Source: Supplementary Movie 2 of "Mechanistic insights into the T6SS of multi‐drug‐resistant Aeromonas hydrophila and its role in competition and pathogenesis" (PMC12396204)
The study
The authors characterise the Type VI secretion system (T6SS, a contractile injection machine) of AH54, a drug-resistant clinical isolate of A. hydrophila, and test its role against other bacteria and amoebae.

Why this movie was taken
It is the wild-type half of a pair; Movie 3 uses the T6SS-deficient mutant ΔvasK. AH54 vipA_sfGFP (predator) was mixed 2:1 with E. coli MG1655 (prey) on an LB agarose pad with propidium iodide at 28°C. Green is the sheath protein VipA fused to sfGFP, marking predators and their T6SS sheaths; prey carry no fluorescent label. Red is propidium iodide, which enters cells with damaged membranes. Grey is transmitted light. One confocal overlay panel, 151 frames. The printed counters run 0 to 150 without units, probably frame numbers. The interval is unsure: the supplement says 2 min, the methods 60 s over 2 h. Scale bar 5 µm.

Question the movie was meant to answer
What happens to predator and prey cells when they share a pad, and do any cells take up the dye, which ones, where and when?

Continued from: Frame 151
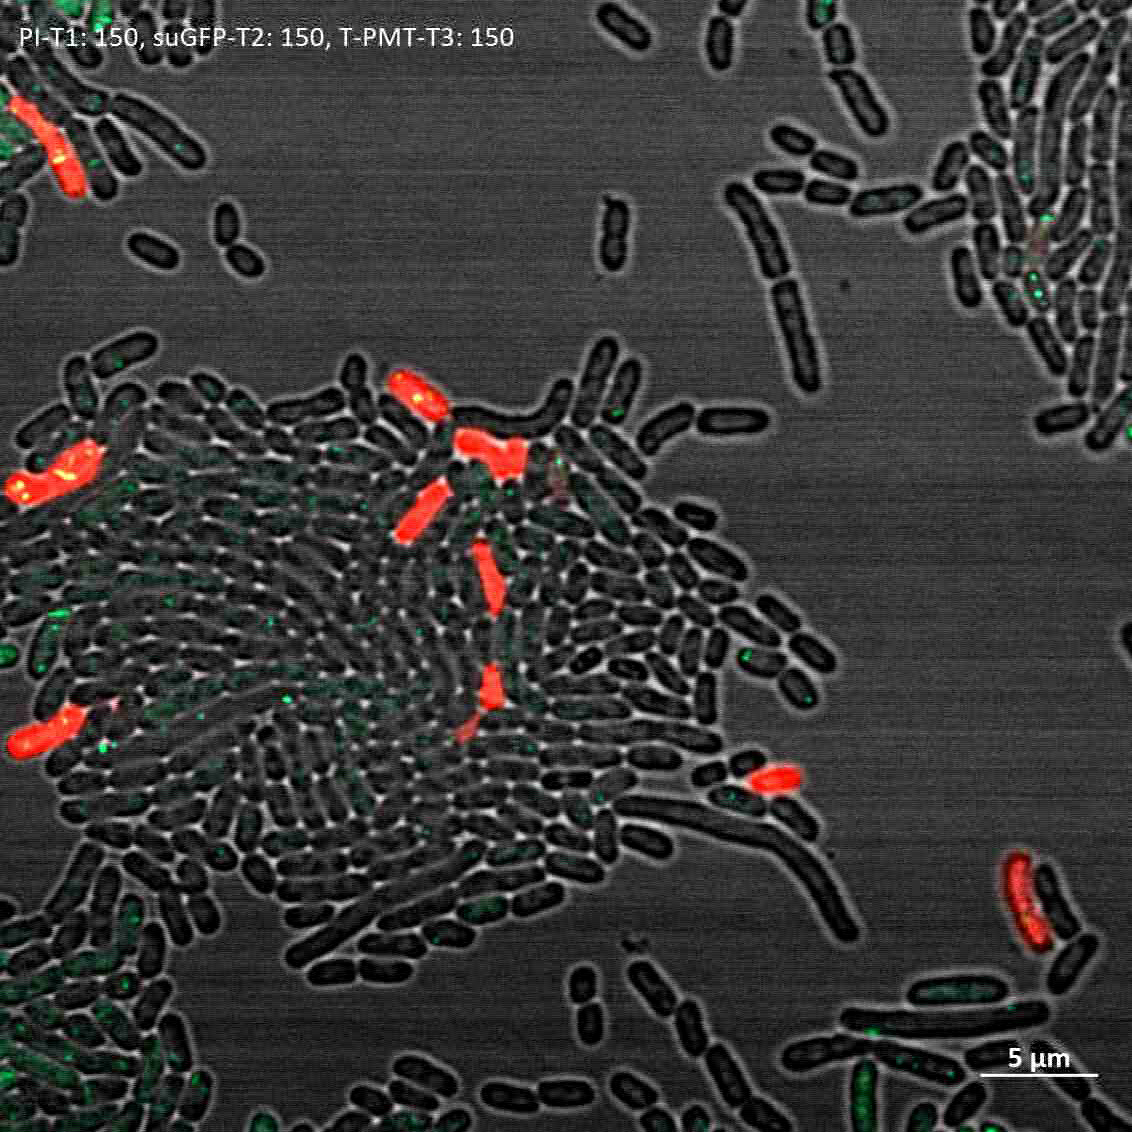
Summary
*A. hydrophila* and *E. coli* shared the pad, and a few prey-like cells next to predators lost their envelope barrier. In T6SSs generally, a VipA/VipB sheath contracts and drives an effector-loaded tube into a touching neighbour, and ClpV then recycles the sheath (PMC4632598). Predators were armed from counter 0. Their VipA foci and bars appeared, vanished and re-formed throughout, even in cells lying alone, but the sampling was too slow to catch a shot. Early propidium-positive cells with VipA bodies were probably predators already dead.

Dark cells in mid-cluster leaked faintly by 27. A predator at the cluster's upper left lost its diffuse VipA by about 24 and filled with dye between 28 and 45. Prey-like cells then failed one by one between about 55 and 78, including one outside the cluster at 63. After a long pause, one more failed at 133. Most prey-like cells survived while the clusters grew. Diffuse VipA nearly vanished from live predators at the end. Focus adds swings but is not the whole cause: between equally sharp frames at 97 and 132, VipA fell by half or more, while fixed VipA in one dead predator did not.

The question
The movie answers mostly. Five cells without VipA became brightly stained, so they were probably prey. A wedge-shaped sixth leaked partly. A seventh, the upper mid-cluster cell, carries a fixed VipA-like spot and may be a predator. One predator died for certain, and a second probably leaked. The prey-like failures were in or beside predator groups, while isolated dark cells stayed dye-free. Frames 0, 36, 85 and 150 show the overall change; 56, 70 and 79 cover most of the prey-like failures, and 150 the last.

In the companion ΔvasK movie (161 frames) no cell took up the dye, VipA stayed diffuse without bright foci, and prey beside predators multiplied; only specks lasting one frame stained. That supports T6SS-dependent, contact-dependent killing. It is one field of each strain, and the ΔvasK field starts less crowded. No injection was seen, many dark cells touching predators survived, and prey were identified only by lacking VipA, which late fading makes unreliable. The uncertain interval prevents a rate in minutes.

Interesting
1. A dying predator's sheaths froze before its envelope leaked. Its diffuse VipA was gone and its bars nearly still by about 24; dye entered from 28. Live cells turned theirs over. The order is clear; loss of ATP for ClpV recycling is a guess. Fast imaging of VipA, ClpV and an ATP sensor could test it.

2. Two prey-like cells shrank long before they stained. The one outside the cluster shortened from about 2.3 to 1.6 µm over some 50 counter steps while its neighbour grew; the one near the cluster's top was bent by 79 and stained at 133. Both then filled and swelled within two steps. Other cells leaked faintly for many steps first. Dye uptake may therefore lag far behind the damage. Shrinkage is clear, its link to T6SS hits a guess. Labelled prey with a turgor or membrane-potential reporter, and single-effector mutants, could test it.

3. Death was patchy despite contact. The right-hand prey-like group stayed dye-free beside armed predators, and the survivor touching the killed cell divided by 132. Survival is fairly clear; shielding by kin, missed shots or sublethal hits are guesses. Tracking labelled prey by contact time and predator number, with wild type and ΔvasK, could separate these.

